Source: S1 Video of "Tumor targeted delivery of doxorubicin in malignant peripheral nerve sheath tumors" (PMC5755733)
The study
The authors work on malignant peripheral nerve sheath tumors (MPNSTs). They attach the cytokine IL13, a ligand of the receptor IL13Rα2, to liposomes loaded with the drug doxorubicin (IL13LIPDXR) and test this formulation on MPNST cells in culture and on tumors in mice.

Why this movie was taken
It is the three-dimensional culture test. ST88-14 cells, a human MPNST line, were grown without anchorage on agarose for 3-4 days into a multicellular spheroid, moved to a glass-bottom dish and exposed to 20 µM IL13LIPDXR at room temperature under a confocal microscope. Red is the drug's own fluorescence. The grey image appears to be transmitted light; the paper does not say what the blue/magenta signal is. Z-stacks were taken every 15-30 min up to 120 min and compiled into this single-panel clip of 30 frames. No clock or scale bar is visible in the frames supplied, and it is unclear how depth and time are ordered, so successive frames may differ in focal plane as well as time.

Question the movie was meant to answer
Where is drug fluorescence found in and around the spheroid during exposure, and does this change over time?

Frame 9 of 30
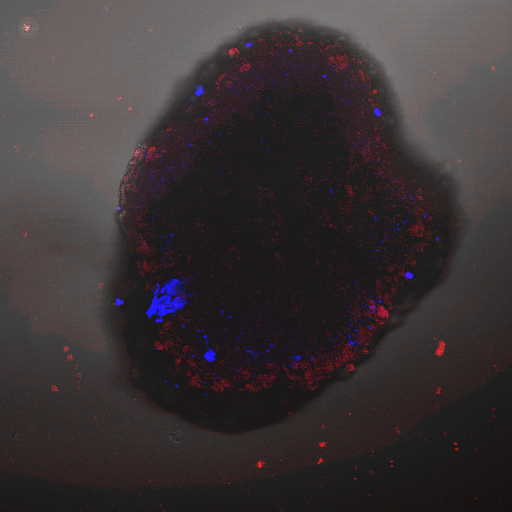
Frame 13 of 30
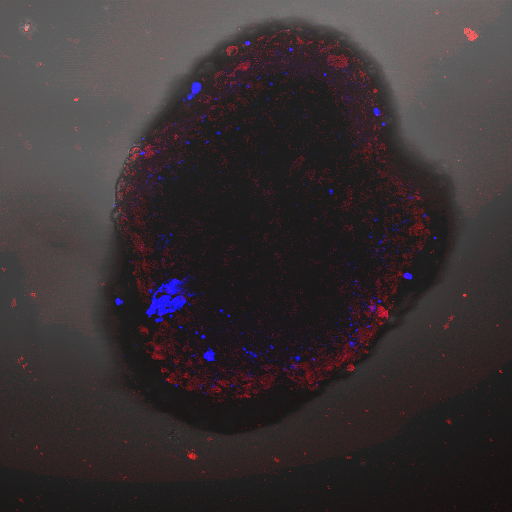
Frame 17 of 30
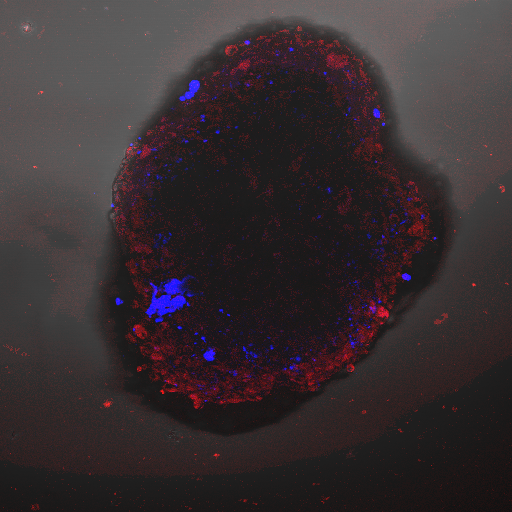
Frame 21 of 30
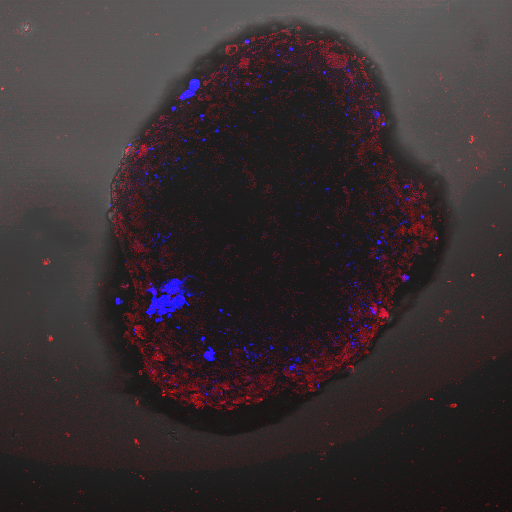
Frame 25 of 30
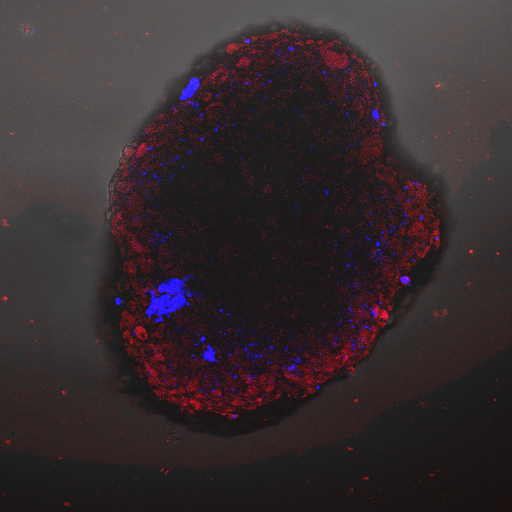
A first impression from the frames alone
The side facing the oncoming medium current may load drug first. Seen: drifting drug-bright clumps travel up the side-lobe side (frames 7-9), leave past the narrow end (11-15), and pass from below the broad end up the opposite side (12-18). They appear to divide around a stationary obstacle, with the broad end and lower lobe flank facing upstream. The drug rim is earliest and strongest there. Established: flow past an object thins the boundary layer and raises particle arrival on the upstream face. Inference: uneven loading could reflect supply by the medium as well as IL13Rα2 or cell state. Tilt and uneven optics are strong alternatives because the rim geometry also differs between sides.

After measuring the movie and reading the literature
Slow current and uneven drug rim on spheroid
In this one movie the liquid around a tumour spheroid creeps from lower right to upper left, and the side facing the current ends up about twice as drug-bright as the opposite side, but it is not clearly first to load and the test that would link the two could not be run.

The link between current and drug loading cannot be tested here: there is one spheroid, no still or reversed flow, and no usable depth series. What follows separates what is seen from that untested cause.

The current is real. Of 29 clump tracks spanning four frames, 27 run up and to the left, against at most 2 tracks when frame order is shuffled. The lower right therefore faces upstream. Movie frames match the paper's S2 panels at about four minutes per frame, so this is movement in time rather than a walk through depth. Few tracks lie directly below or beside the lower flank, so where the stream divides is only roughly known.

By the end, the upstream face carries about 1.5 to 2 times the drug signal of the downstream face, depending on the measure, and the upstream axis is close to the best of all axes. A simpler cosine fit is less selective: a sixth of directions fit as well. The broad end is equally bright but lies partly off that axis.

The word 'first' does not hold up. Upstream, downstream and narrow-end rims reach the same low level at frame 5; the broad end lags until frame 8. Early comparisons change with measure: red density points elsewhere in frames 6-9, while a local-contrast measure does point upstream.

Three further checks limit the causal reading. At the broad end and lobe the drug ring moves outward with time, so the section meets new cells; none of 23 spots followed from frame 11 to 30 lies in the broad-end quadrant. Fixed spots upstream brighten somewhat more than downstream ones (20.8 against 15.2; 10 and 8 spots), but the lobe quadrant matches upstream. Clumps looked scarce downstream, as a wake would give, but implanted clumps vanish there too under one possible display rule, so that support is withdrawn. For the flow idea, ring motion alone does not predict loading, and with an assumed scale the drift is fast enough to matter for liposomes but not for free drug.

The paper's figures show the uneven rim without comment, and its text does not mention a current. Theory already predicts upstream-biased supply at such flows (PMC11774591). What remains is a modest caution: this 'still' dish was not still, and one section of a lopsided spheroid should not be read as uniform exposure.

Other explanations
1) Flow-supplied loading, about 0.25. For: late upstream/downstream ratio 1.5-2.1, near the best of all axes; fixed upstream spots gain somewhat more (20.8 against 15.2; n=10, 8). With ASSUMED 1.5 um/px and liposome D of 4 um2/s, speed is about 0.1 um/s and Peclet about 6, against about 0.06 for free doxorubicin. Against: no reliable early lead; the broad end lags; fixed-spot difference weak, and 270-360 deg gains as much (20.2); broad-end and lobe signal off axis. The apparent clump-poor wake (0.74 clumps per 10,000 px per frame at 225-270 deg against 2.9 at 45-90) is WITHDRAWN as support: implanted clumps were recovered 100/100 everywhere if red adds to grey, but only 1/100 at 225-270 if the overlay takes the maximum, and the overlay rule is unknown.
2) Illumination or display, about 0.15 (raised by that test). For: transmitted background falls from about 106 at the top to 36 at the bottom, and a maximum-type overlay would hide red on bright grey. Against: the spheroid body is dark on all sides; red-only S2 panels look the same by eye; late blue puncta do not follow red (r = -0.09, -0.02), although at frame 11 they do (r = 0.60).
3) Varying cell state, receptor or viability, about 0.13. Untestable: no stain on the spheroid.

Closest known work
Nearest: PMC11774591 (opened by keyword), theory and simulation: flow at Peclet about 1-100 raises solute on the upstream side of a 3D culture and lowers it downstream. Same: proposed mechanism and range. Differs: steady, consumed solute in a pumped chamber; no liposomes; no experiment of this kind. Left as new: only an observed coincidence of drift and a brighter upstream rim in one unpumped liposome test.
PMC6864993 (opened by keyword): nanoparticle uptake in perfused against static spheroids; passages returned do not compare upstream and downstream.
PMC8757790 and PMC9736094 (opened): perfused spheroids; no match for the sidedness terms searched.
PMC11936199 and PMC6572593: abstract openings only; liposome uptake and drug depth in spheroids.

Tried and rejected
Three-frame linking with rim spots, replaced by masked four-frame tracks. Failed polar script, rerun. Ring motion as sole explanation: r = 0.11. 'Upstream loads first': not supported by threshold frames, and measure-dependent. Depleted wake: withdrawn after the implant test. Optical asymmetry: neither confirmed nor excluded. Fixed-cell test: weak upstream excess, none possible at the broad end. Seven searches found no direct experimental match.

